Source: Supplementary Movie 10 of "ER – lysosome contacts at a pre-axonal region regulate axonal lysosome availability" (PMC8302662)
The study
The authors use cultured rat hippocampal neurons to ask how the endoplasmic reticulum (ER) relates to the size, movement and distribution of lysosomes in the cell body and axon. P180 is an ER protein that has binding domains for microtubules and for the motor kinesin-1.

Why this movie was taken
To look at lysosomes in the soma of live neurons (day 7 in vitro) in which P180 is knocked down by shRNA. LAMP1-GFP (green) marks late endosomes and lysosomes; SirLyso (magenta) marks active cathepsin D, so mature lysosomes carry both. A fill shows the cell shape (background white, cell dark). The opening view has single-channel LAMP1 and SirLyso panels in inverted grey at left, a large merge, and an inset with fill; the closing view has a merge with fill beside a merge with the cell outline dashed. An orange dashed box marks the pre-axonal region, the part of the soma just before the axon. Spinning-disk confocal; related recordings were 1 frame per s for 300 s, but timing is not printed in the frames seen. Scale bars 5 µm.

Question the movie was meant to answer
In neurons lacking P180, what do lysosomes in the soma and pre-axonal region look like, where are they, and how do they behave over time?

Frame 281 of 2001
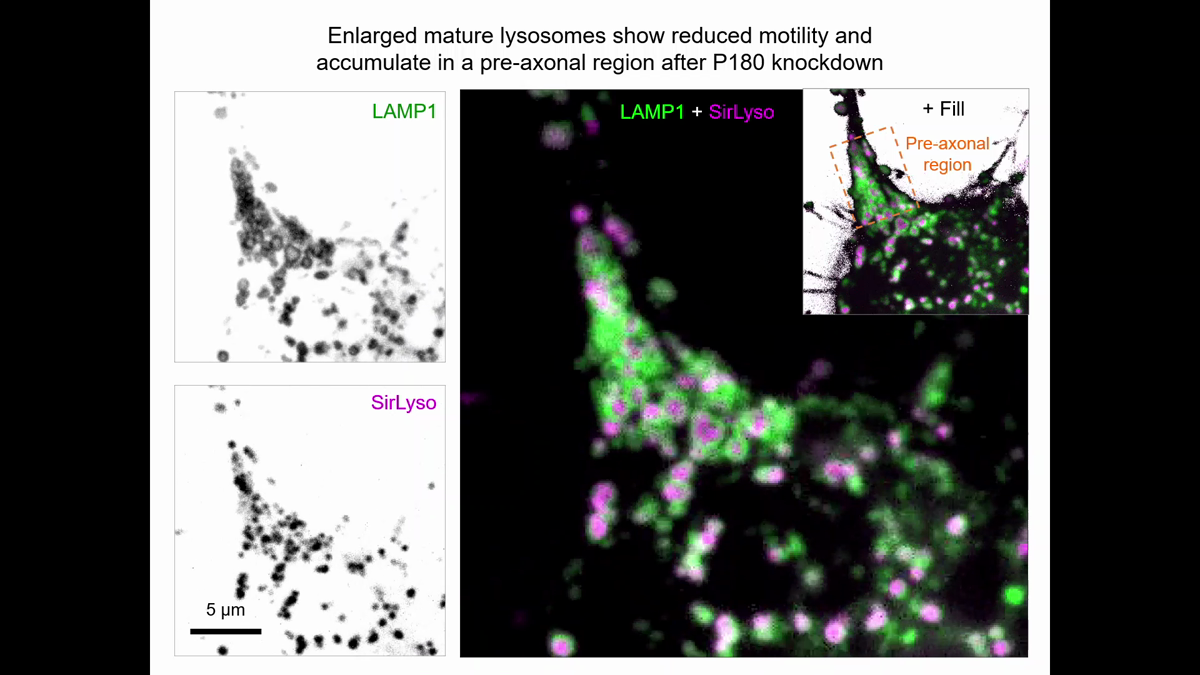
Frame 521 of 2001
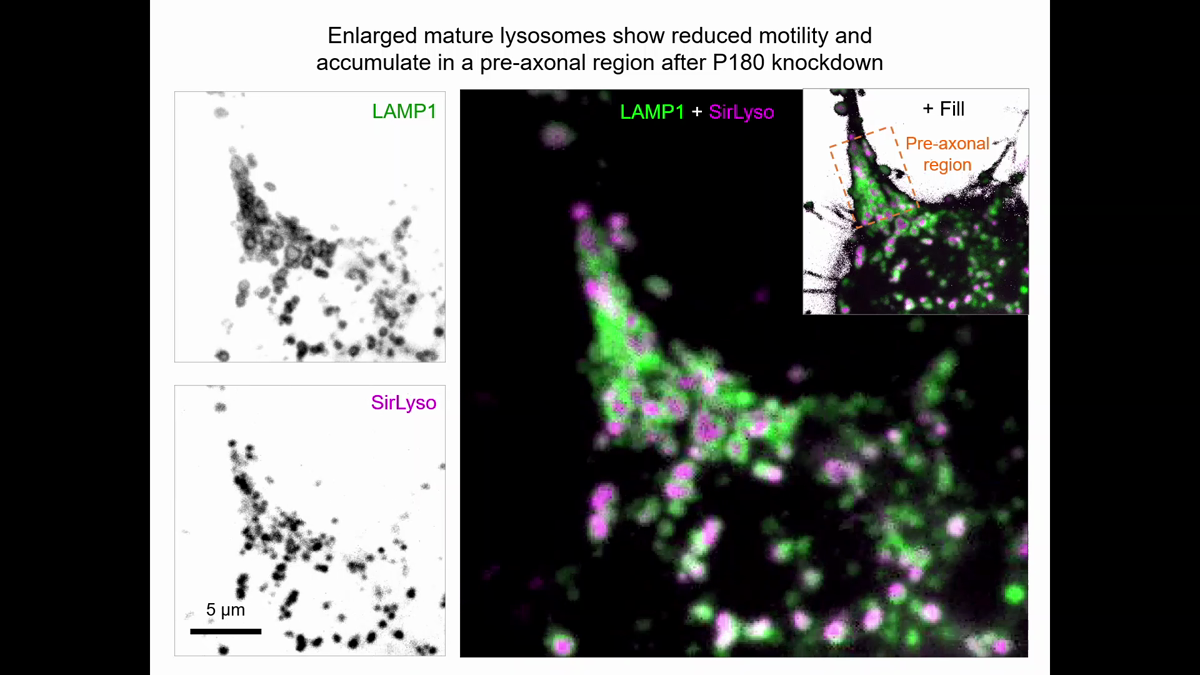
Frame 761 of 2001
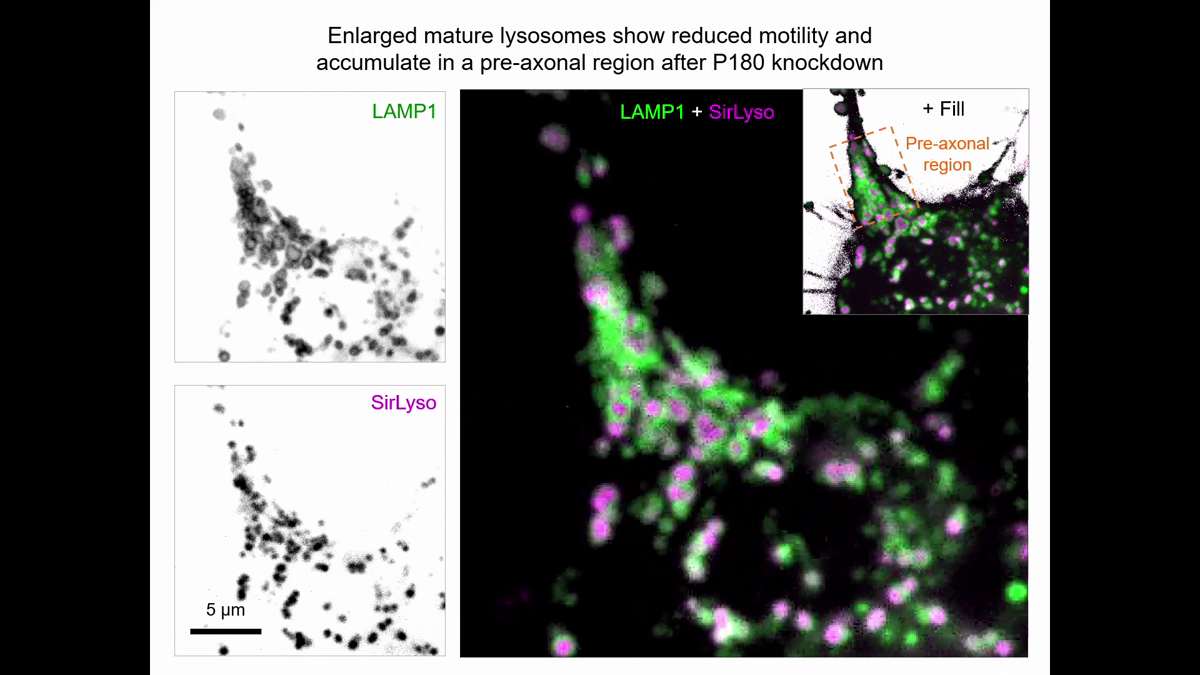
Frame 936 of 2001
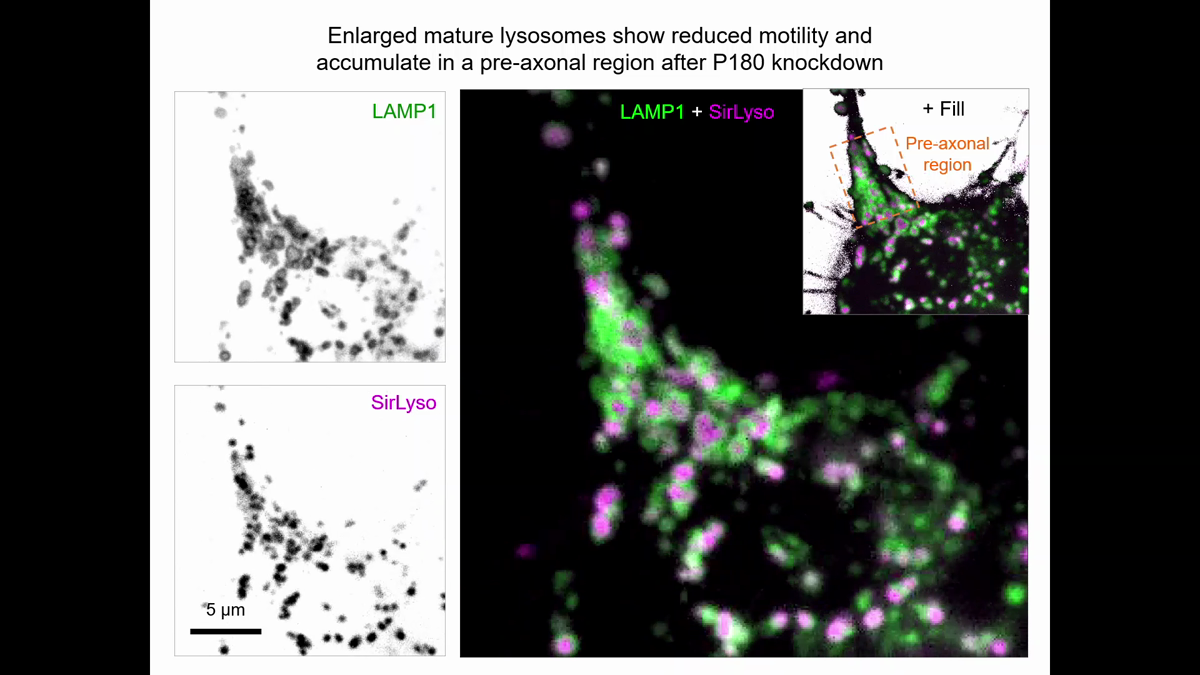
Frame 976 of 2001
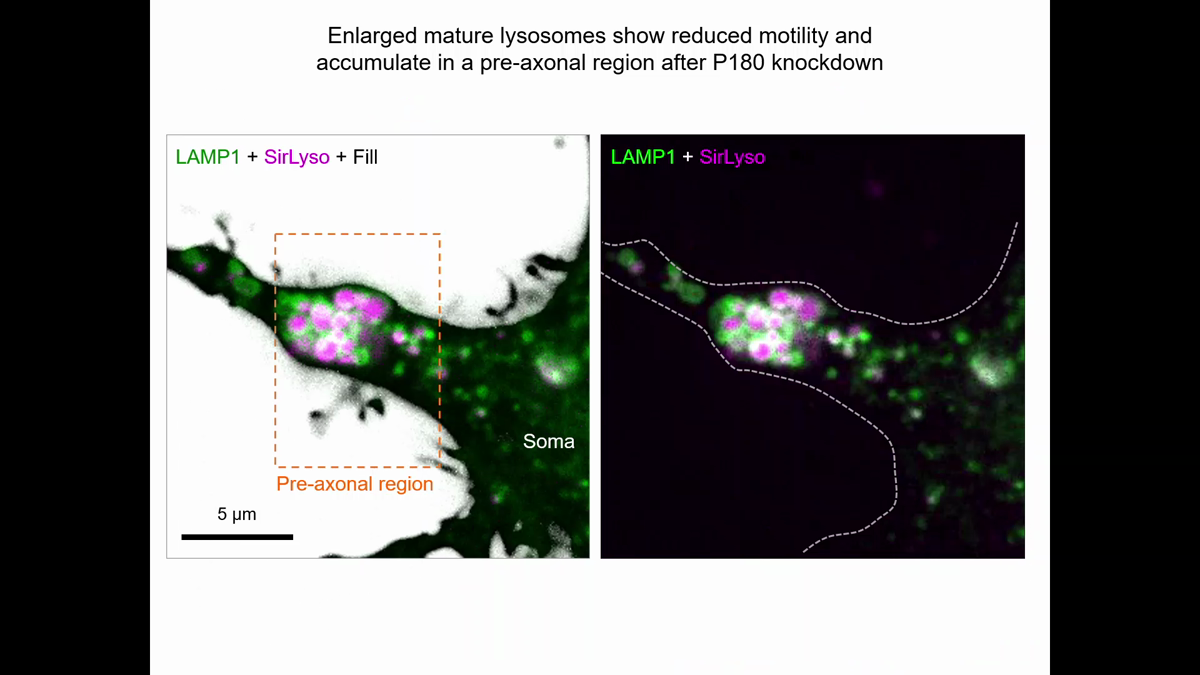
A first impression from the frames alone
Outbound and inbound lysosomes pause at the same place in the proximal axon, next to a dim stationary LAMP1 spot. The frames show the small mature lysosome pausing here on its way out (about frame 275). A SirLyso-positive lysosome coming back stops at nearly the same place (about 714-769), moves outward (823), then returns to it (933-936). A faint LAMP1 spot is visible at about this place in many frames before, between and after these visits. The notes treat each pause separately. Inference: a fixed local feature, such as an ER contact, an actin patch, a microtubule end or a stationary endosome, could act as a stopping point for both directions of travel. Vesicle stalling at actin- or ER-rich sites is known in neurons generally, but none of these is labelled here. Only two lysosomes sample the site.

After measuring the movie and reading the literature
Lysosomes slow beside a fixed axonal spot
In one nerve cell lacking the ER protein P180, one lysosome leaving and one entering lingered beside a faint, fixed LAMP1 dot in the axon, but seven of their nine measured pauses were elsewhere, so the movie does not show that the dot is a special stopping place.

The tests that this claim needs first. Clustering of pauses at the spot could be run, and came out non-significant (p = 0.26 and 0.13), with a test that finds a simulated trap only 13.5% of the time. Repetition in another P180-knockdown axon could be run and was also non-significant (p = 0.13-0.23), with a test that does find synthetic stalls. Labelling of actin, ER or microtubule ends cannot be run on this movie.

What is seen, in one cell with two lysosome passages: a mature lysosome leaves the packed neck and another (or the same one) comes back, both along the right side of the axon. Beside that path lies a faint LAMP1 spot. The spot is real: it is there in 223 of 223 decoded frames, at 37 grey levels against almost zero in most empty boxes. In the single-channel panels it shows in LAMP1 and not in SirLyso. It lies at a small shoulder of the axon outline. It could be a docked immature endosome, or surface LAMP1 or bleed-through in a small protrusion.

The outbound lysosome waits twice more than 1 µm short of the spot, creeps up to it, sits on it for a few seconds and then jumps at least 1.35 µm outward. This part of the first account holds. The return was misread. The inbound lysosome passes the spot without stopping, stalls 0.9 µm nearer the soma for about 9 s, jumps back to the spot for about 5 s, moves 1 µm outward, and then shuttles across it until the end. Two of nine scored pauses are close to the spot; seven are elsewhere. Time near the spot is twice the average (22% vs 11%), but other positions do as well. One suggestive, untested point is an organelle in the parallel lane that dwells at the same level.

In Movie 9 most movers cross four stationary spots without stopping; one pauses near two of them and another stalls away from all. Control axons also hold many stationary spots.

The paper counts stationary and moving lysosomes, and Fig. 6a shows movers both ending at and crossing fixed lines; Supplementary Fig. 6 plots somatic motility, size, fusion and fission. Pause sites are not analysed in what I read. Lysosome stalling at actin patches is established in dendrites.

My reading is ordinary stop-and-go motion past a fixed spot (about 0.65); a true local impediment is possible (about 0.25). The cause is untested.

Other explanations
(1) A real local impediment (actin at the base of a protrusion, microtubule end, or ER contact). Needed tests, not possible here: actin, ER and microtubule-end labels; more passages. For: creep then a jump of at least 1.35 µm; shoulder of the fill outline; left-lane dwell at the same level; actin patches stall dendritic lysosomes (PMC6669925). Against: free passage at 709-713, equal or longer pauses elsewhere, non-significant clustering. About 0.25.
(2) A stationary endosome or lysosome tethers or crowds passing ones. For: persistent LAMP1 spot, SirLyso not detected; touching appearance at 249-277 and 849-897. Against: in Movie 9 most movers pass stationary spots, and proximity to spots is no higher than chance; contact is not resolved. About 0.08.
(3) Spot is noise or a passing carrier: excluded. Not excluded: LAMP1 at the surface or in a small protrusion, or bleed-through from the fill.
(4) Drift or focus as the cause of the pauses: about 0.02; neighbouring bodies wander by a few px (up to about 11 px over the movie) while the lysosome moves tens of px.

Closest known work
Nearest opened: PMC6669925 (passages): lysosomes in hippocampal DENDRITES frequently stall at F-actin patches, often at spine bases; kinesin cargo is blocked and myosin V tethers; tested against randomly shifted masks. Same: local pause sites for lysosomes. Differs: dendrites, DIV17, actin labelled; here proximal axon, P180 knockdown, nothing labelled. It cites axonal actin hotspots at stationary endosomes (Ganguly et al. 2015, not opened). Left as new: only the axonal place and a possible two-way stop, neither established here.
Source, PMC8302662 (passages): counts stationary and moving axonal lysosomes; no pause-site analysis.
Abstract or opening only: PMC7873188 (axonal vesicle precursors pause at microtubule ends); PMC5581344 (myosin-V stalls kinesin cargo at the axon initial segment); PMC10645962 (blocked roads and traffic jams of cargos).

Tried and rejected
Spot as noise or carrier: rejected. Drift as cause: rejected. Axon bottleneck at the spot: not found; outline about 1.2 µm wide there, 1.0-1.4 µm in neighbouring rows free of the attached bleb. Clustering in the main movie: not significant, low power. Movers near stationary spots in Movie 9: not significant, with a working positive control. First tracker jumped to the left-lane organelle at 717-761 and was replaced by a lane-masked one. The second cell was viewed as a projection only, not used as a test. Whether the outbound and inbound lysosomes are the same organelle is unknown.

